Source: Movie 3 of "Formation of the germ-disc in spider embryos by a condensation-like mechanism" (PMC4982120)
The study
The author develops ways to label cell outlines in live and fixed embryos of the common house spider Parasteatoda tepidariorum, and uses them, with inhibitors and time-lapse imaging, to study how the germ-disc (the disc of embryonic cells on one side of the egg) forms.

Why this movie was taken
To follow cells live during late germ-disc formation. One otherwise untreated embryo was injected at late stage 3 with FITC-conjugated wheat germ agglutinin (WGA), a lectin that binds sugars on cell membranes. The same embryo is shown twice: A (left), FITC-WGA fluorescence, green; B (right), bright field (BF), where nuclei with their surrounding cytoplasm can be seen. The labelled region lies between the primary thickening (the germ-disc centre) and the germ-disc rim. An asterisk in B, present from minute 70 onwards, marks the primary thickening. The printed clock runs from 5 to 350 min, about 5 min per frame. Recorded at room temperature; no scale bar.

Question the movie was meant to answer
What happens to the outlines, size and arrangement of the cells in this region over time, and how does the WGA label itself behave?

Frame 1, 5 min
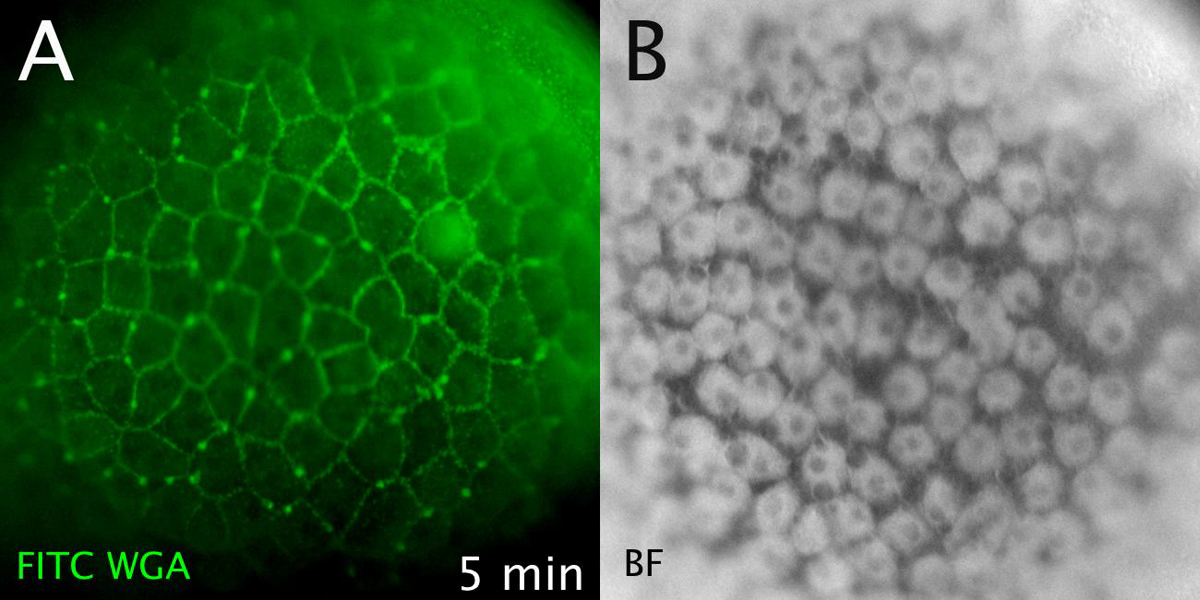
The surface of a spider embryo is becoming an epithelium over a large yolk mass. In Parasteatoda, cleavage nuclei reach the periphery, each with its own island of cytoplasm, and the cells then gather on one side of the egg as the germ-disc; cells internalise at its centre, including those of the cumulus, a signalling cell group (PMC9535882). The injected WGA binds sugars on surface glycoproteins, so it reports cell outlines, while bright field reports the nuclei and surrounding cytoplasm. Following both tests whether cells between centre and rim shrink, divide or rearrange as the disc forms, and whether the lectin stays at the membrane or is taken up.

At 5 min the cells already tile the surface as large, mostly five- or six-sided polygons, and at least one, toward the rim, is caught dividing: its outline and cytoplasm are both pinched into a dumbbell. WGA marks the borders as beaded lines, strongest where several cells meet, with little label inside most cells. One rimward outline encloses a diffuse, out-of-focus bright body smaller than the cell, perhaps dye left at the injection site or a damaged cell. In bright field each pale, rounded island surrounds a darker nucleus, with dark gaps between islands. WGA borders meet across those gaps, so they lie inside the cells and are probably yolk-rich: another movie of this study shows yolk granules within labelled cells. The cells are broad and not yet compacted.

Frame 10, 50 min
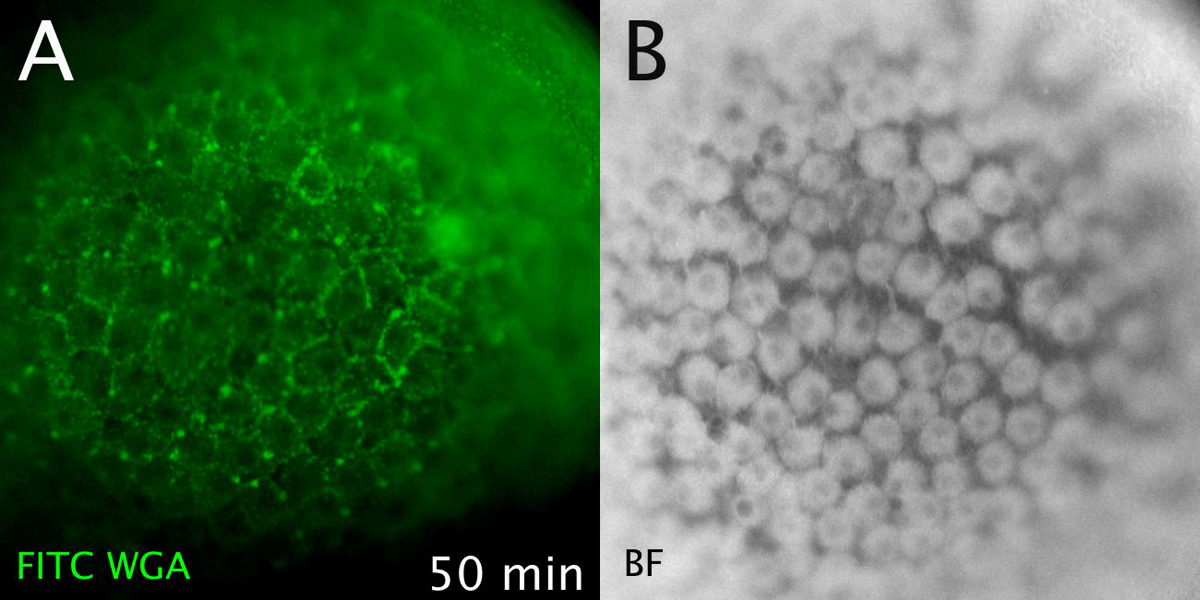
The cells are drawing closer together, a few are dividing, and the WGA is leaving their borders, probably because they internalise part of it. After allowing for a drift of the whole sheet toward the thickening, the patch loses about 11% of its projected area by 50 min, shortening both toward the thickening and around it. Gaps narrow and some ragged islands become rounder.

Division is scattered rather than a wave. The pinched rimward cell separates into two by 10–15 min, with only weak WGA along the new border, as expected if that membrane is new. A mid-region cell swells, turns mottled and shows two nuclei by 20 min, and becomes two rounded islands by 45 min. Its neighbour shows two nuclei at 35–40 min and is still unresolved at 50 min. Most other cells keep one nucleus, so the tightening mainly reflects cells reducing their surface, probably by losing yolk, as the dextran-labelled clone in another movie of this study does.

WGA puncta multiply inside cell territories by 25 min, while outlines are still largely continuous. Borders are visibly broken by 35 min, and roughly half of their length is traceable at 50 min. Endocytosis of lectin-bound glycoproteins would explain this order, though multivalent WGA could also cluster them at the surface. Many bright spots at cell corners stay in place, so not all puncta are internalised. Contacts need not have been lost: bright field still shows a sheet.

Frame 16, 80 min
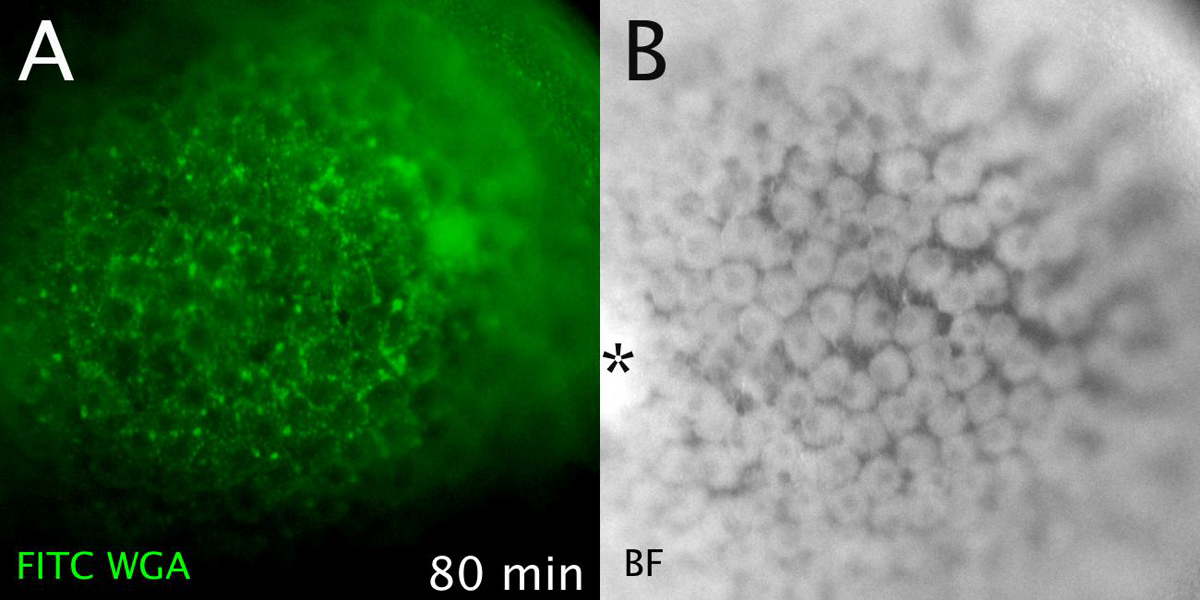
The cells compact faster as an intact sheet, and the germ-disc centre comes into view beside them. The patch loses about a fifth of its projected area in 30 min, shortening slightly more around the thickening than toward it. Most islands keep their neighbours and a visible nucleus. Cells nearer the thickening press together with thin seams while wider gaps persist toward the rim, yet both halves of the patch shrink about equally, so the difference in gaps does not show that the central cells condense faster. The whole sheet also drifts rimward, which helps bring the bright, dense thickening into the field from about 65–70 min.

Scattered divisions continue. The mid-region cell that had two nuclei at 35–40 min resolves into smaller rounded cells by about 65–70 min. From 65–75 min a few cells beside the thickening turn grey and mottled, several with paired dark nuclei, probably entering division, while most of the sheet does not.

The last WGA-outlined borders, mainly in rimward cells, fragment gradually, leaving roughly a third of the starting border length by 80 min. Puncta dominate, many lying around dark, rounded cell centres. This supports continued uptake into vesicles kept outside the nucleus, although fewer corner spots now hold their original places and surface clusters cannot be excluded. The lectin no longer reports cell outlines reliably, even though bright field still shows packed cells.

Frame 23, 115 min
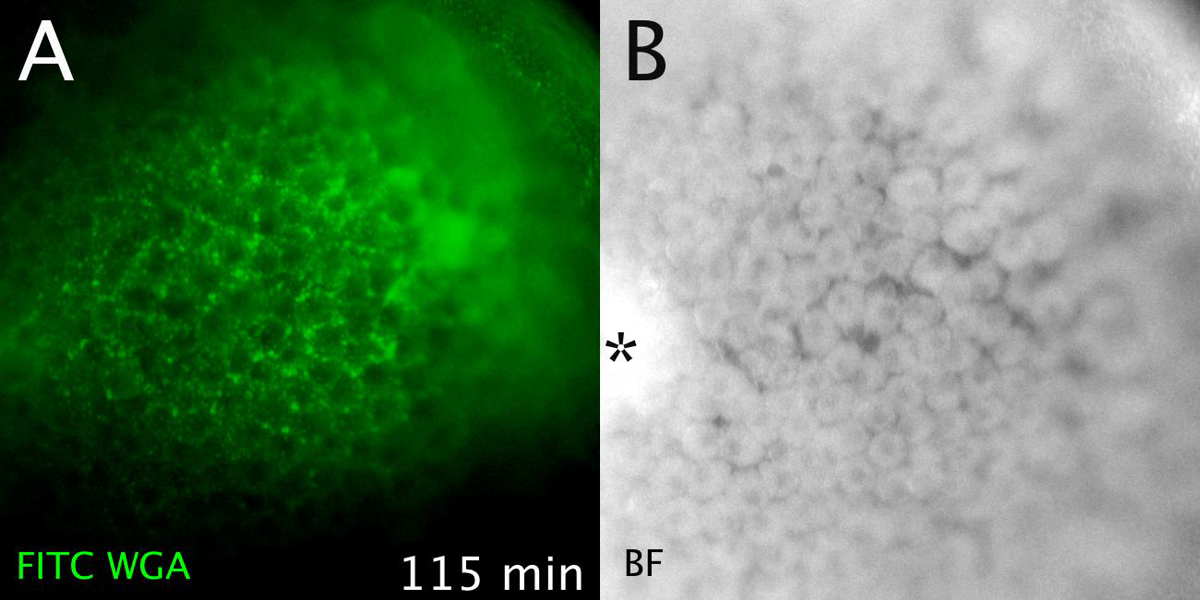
The cells are closing most of the remaining spaces between them, turning a loose mosaic of cytoplasmic islands into a nearly continuous sheet. The patch again loses about a fifth of its projected area in 35 min, now slightly more in its rimward half, so rimward cells are catching up with those near the primary thickening. A few clefts persist, including one in the middle of the region and some beside the thickening, so closure is uneven.

Many islands keep their neighbours and a visible nucleus, but a few divide. A cell beside the thickening that was mottled with two dark nuclei at 75–90 min becomes two rounded cells with a dark cleft at their edge by 95–100 min, and a neighbouring mottled patch breaks into several smaller cells by 100–110 min. New clefts beside the thickening therefore partly follow division. Condensation still dominates. It probably needs actin, since in another movie of this study cytochalasin D blocks germ-disc formation, and probably involves yolk loss; this movie tests neither. Bright field also loses contrast, exaggerating the apparent closure.

WGA does not return to continuous outlines. Its puncta form a mesh around many dark, rounded centres, probably nuclei. This fits endocytosed lectin packed into the thin cytoplasm between nuclei, though some puncta may still lie at the borders.

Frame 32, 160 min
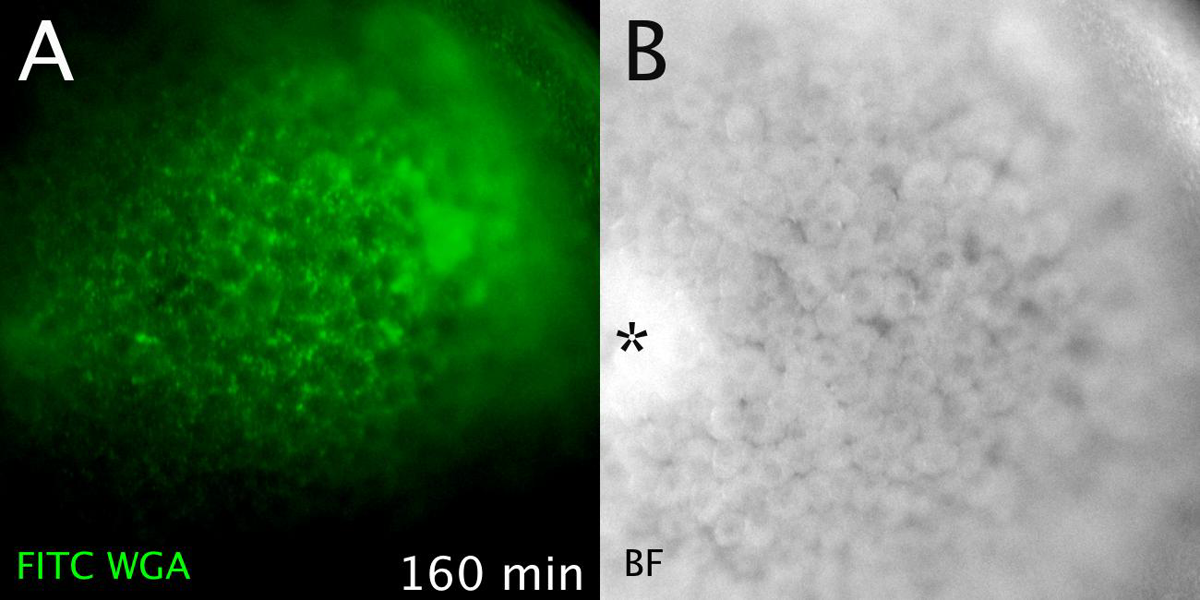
The cells keep sealing the sheet, but condensation is slowing: the patch loses about 13% of its projected area in 45 min, roughly half the earlier rate. Rimward clefts that were long and dark at 115 min shrink to short slits, and the persistent gap in the middle of the region narrows without closing.

Beside the primary thickening the change is not one-way. From about 120 min a group of cells there turns grey and mottled, dark clefts open around them at 135–145 min, and the clefts thin again by 160 min. Cells that divided earlier looked the same, so some of these are probably dividing while their neighbours adjust contacts, but daughters cannot be resolved and a small focus shift could also reveal or hide such clefts. Elsewhere there is no division wave or large-scale neighbour exchange. The thickening and nearby cells shift slightly rimward, at least partly through whole-embryo drift.

WGA stays punctate around dark, probably nuclear, centres, with no return of outlines. One elongated clump near the thickening persists from about 130 min, perhaps aggregated lectin or fused endocytic compartments. The smeared puncta at 160 min probably reflect motion or focus rather than a new distribution.

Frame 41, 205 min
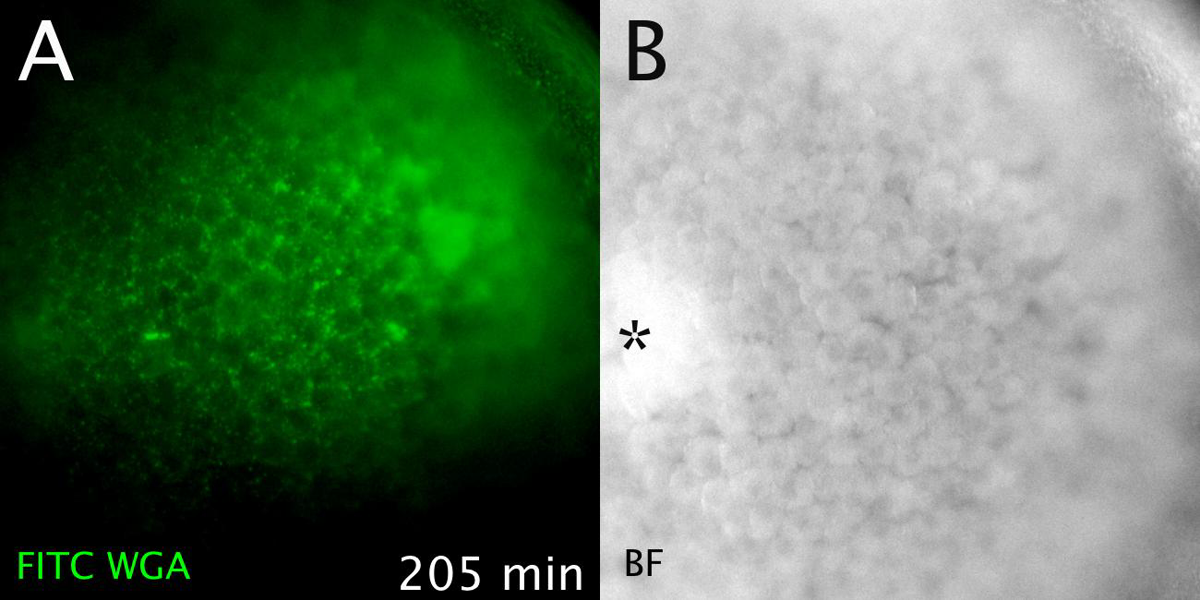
The cells have almost finished sealing this part of the sheet, and condensation fades: the patch loses only about 7% of its projected area. The clefts beside the primary thickening fade by about 185 min, and the long-lived gap in the middle of the region dwindles after that.

Toward the rim a few cells probably divide. A large pale cell turns mottled by 165 min. At 170 min a rounded, dark-edged cell stands in its place beside a second bright one, and its edge fades by about 195 min; the two look like fresh daughters, although a change in depth could also produce the rim. Next to it another patch darkens and becomes mottled at 185–190 min, then shows smaller cells separated by thin clefts by 205 min. The brief clefts around these cells suggest that contacts part and reseal around rounding cells within a cohesive sheet. Bright-field contrast still falls slightly.

WGA remains separate puncta around dark centres, consistent with retention in vesicles. The smear seen at 160 min sharpens by 165 min, supporting motion or focus as its cause. The clump near the thickening drifts slightly rimward with the sheet. The diffuse bright body near the rim stays put, but neighbouring cells have slid past it during the movie, so it is no guide to how far the sheet has moved.

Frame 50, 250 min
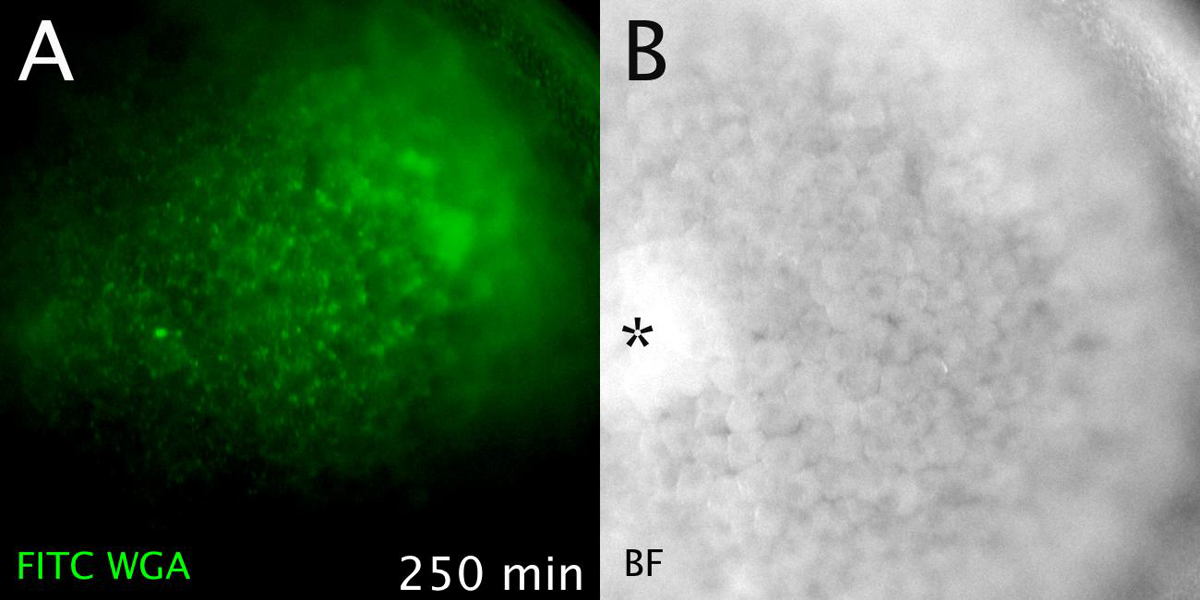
The cells now hold their positions in a nearly closed sheet: its projected area changes by only about 2%, so condensation of this patch is essentially over. What remains is local. The clefts that opened rimward around 185–195 min fade early in this interval, leaving close-packed, rounded cells, some of them small, while the small mid-region gap persists. Sealing is still not uniform: clefts near the primary thickening remain clear or sharpen, and a dark gap toward the rim lengthens by 245 min. At 225–230 min this gap consists of several rounded dark globules, and at 245–250 min it is dark in WGA as well. It could be a real separation, but yolk held in or between the cells would look the same, and yolk granules of this kind are seen leaving germ-disc cells in another movie of this study. I see no division wave.

WGA stays punctate and grows dimmer, perhaps through bleaching, dispersal or lysosomal breakdown, or because cells shift in depth. The clump near the thickening shortens into a compact body with a small punctum beside it, while the rimward clump becomes indistinct. Compaction or splitting of an endocytic compartment, or of a lectin aggregate, would fit. The streaked puncta at 250 min are probably motion blur.

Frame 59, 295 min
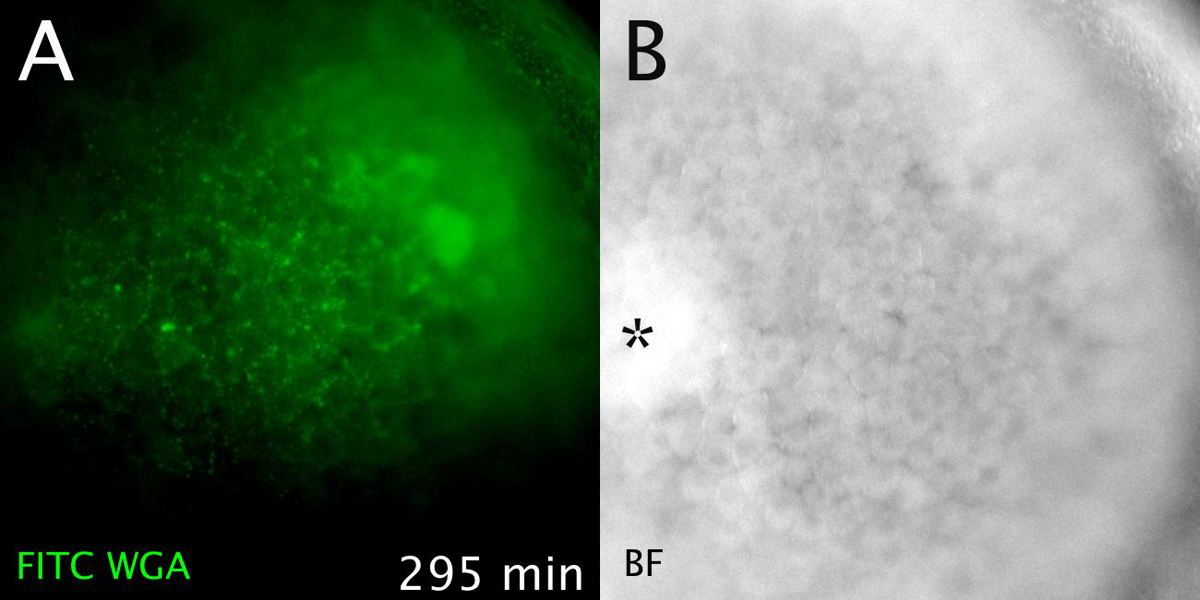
The cells are holding their neighbours while the sheet settles into a smoother, finer mosaic. The rounded cells that stood out at 250 min flatten into neighbours with faint borders by 295 min, and many look smaller. The patch keeps its projected area to within about 1%, so collective shrinkage does not explain the finer pattern. Scattered divisions could: near the rimward gap a cell is grey and mottled at 250–265 min, and smaller cells with separate nuclei lie there by 275–285 min, although mother and daughters cannot be matched with certainty.

Clefts beside the primary thickening mostly fade, although a slit opens there around 285 min and then weakens. The mid-region gap persists. The rimward gap shortens to a compact dark spot and is no longer distinct in WGA, so it has probably partly closed or lost yolk.

WGA puncta sharpen again by 255 min, supporting motion blur at 250 min, and stay scattered around dark centres. The clump near the thickening stretches and turns slightly but moves only with the sheet. Internalised lectin therefore probably stays within its cells, with no sign of its return to continuous borders.

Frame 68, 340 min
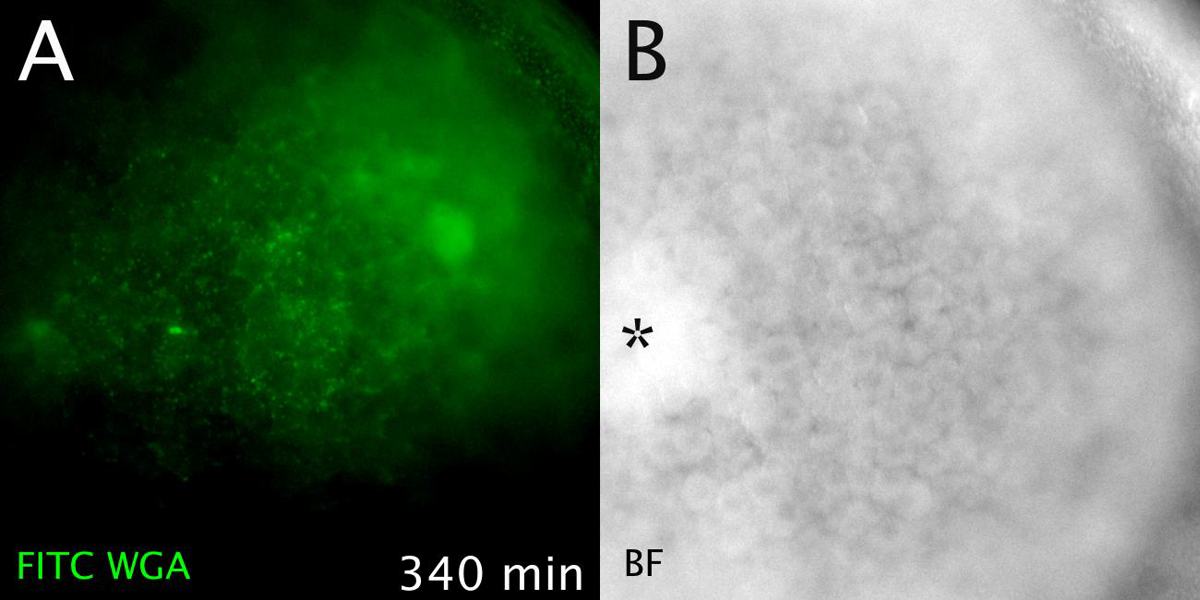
The cells remain a cohesive sheet with no further condensation, its projected area staying within about 3%, but a small group in the middle of the region probably divides late in this interval. Most cells keep faint, close-packed, rounded borders, and the compact rimward gap fades by 340 min. Next to the long-lived mid-region gap, two cells whose centres are conspicuously dark at 305–315 min lose that contrast and become grey and mottled by 320–330 min. At 335–340 min thin clefts appear in the same place and outline small cells, one cleft running between two of them. Dividing cells looked like this earlier, so this is more likely division than tension alone, though daughters are not cleanly resolved.

WGA puncta look denser in roughly the same patch, as would happen if rounding cells gathered their vesicles. A small change in depth or focus could also bring that patch out, since rimward puncta blur as it sharpens. There is no division wave.

The elongated WGA clump near the thickening shifts slightly rimward, by about as much as the whole sheet drifts. Elsewhere WGA becomes finer and dimmer but never redraws continuous borders. This fits continued retention in small endocytic compartments, with bleaching or breakdown possibly reducing the signal.

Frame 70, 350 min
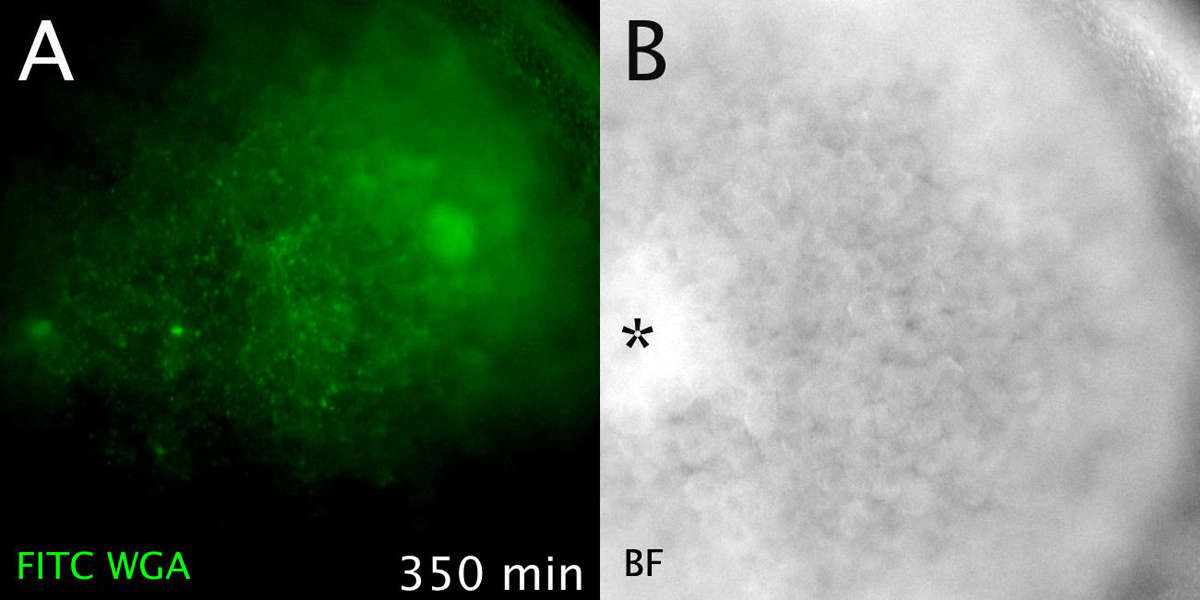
The sheet ends this interval closed and cohesive, with no sign that the local patch is pulling apart. The thin clefts near the mid-region gap at 340 min soften by 345 min and are mostly faint, short seams by 350 min. Two small, rounded cells with separate dark centres now lie side by side where the mottled patch had been, while surrounding cells keep close-packed borders. Clefts that open and reseal around small new neighbours fit a division that has just finished, although a depth change cannot be excluded. The denser WGA puncta persist in that patch, so vesicles may still be gathered there. A WGA spot beside the thickening sharpens meanwhile, which favours some shift in depth.

The clump near the thickening goes from elongated to compact in place, and the projected area of the sheet changes by less than 1%, so condensation is negligible here. WGA ends as puncta without redrawn borders, probably held in endocytic compartments. Over the whole movie the patch shrank to a little under half its starting area, almost all of it by about 205 min, while scattered cells divided within it. Cells shrinking their surface therefore account for most of the tightening, and divisions make the mosaic finer.

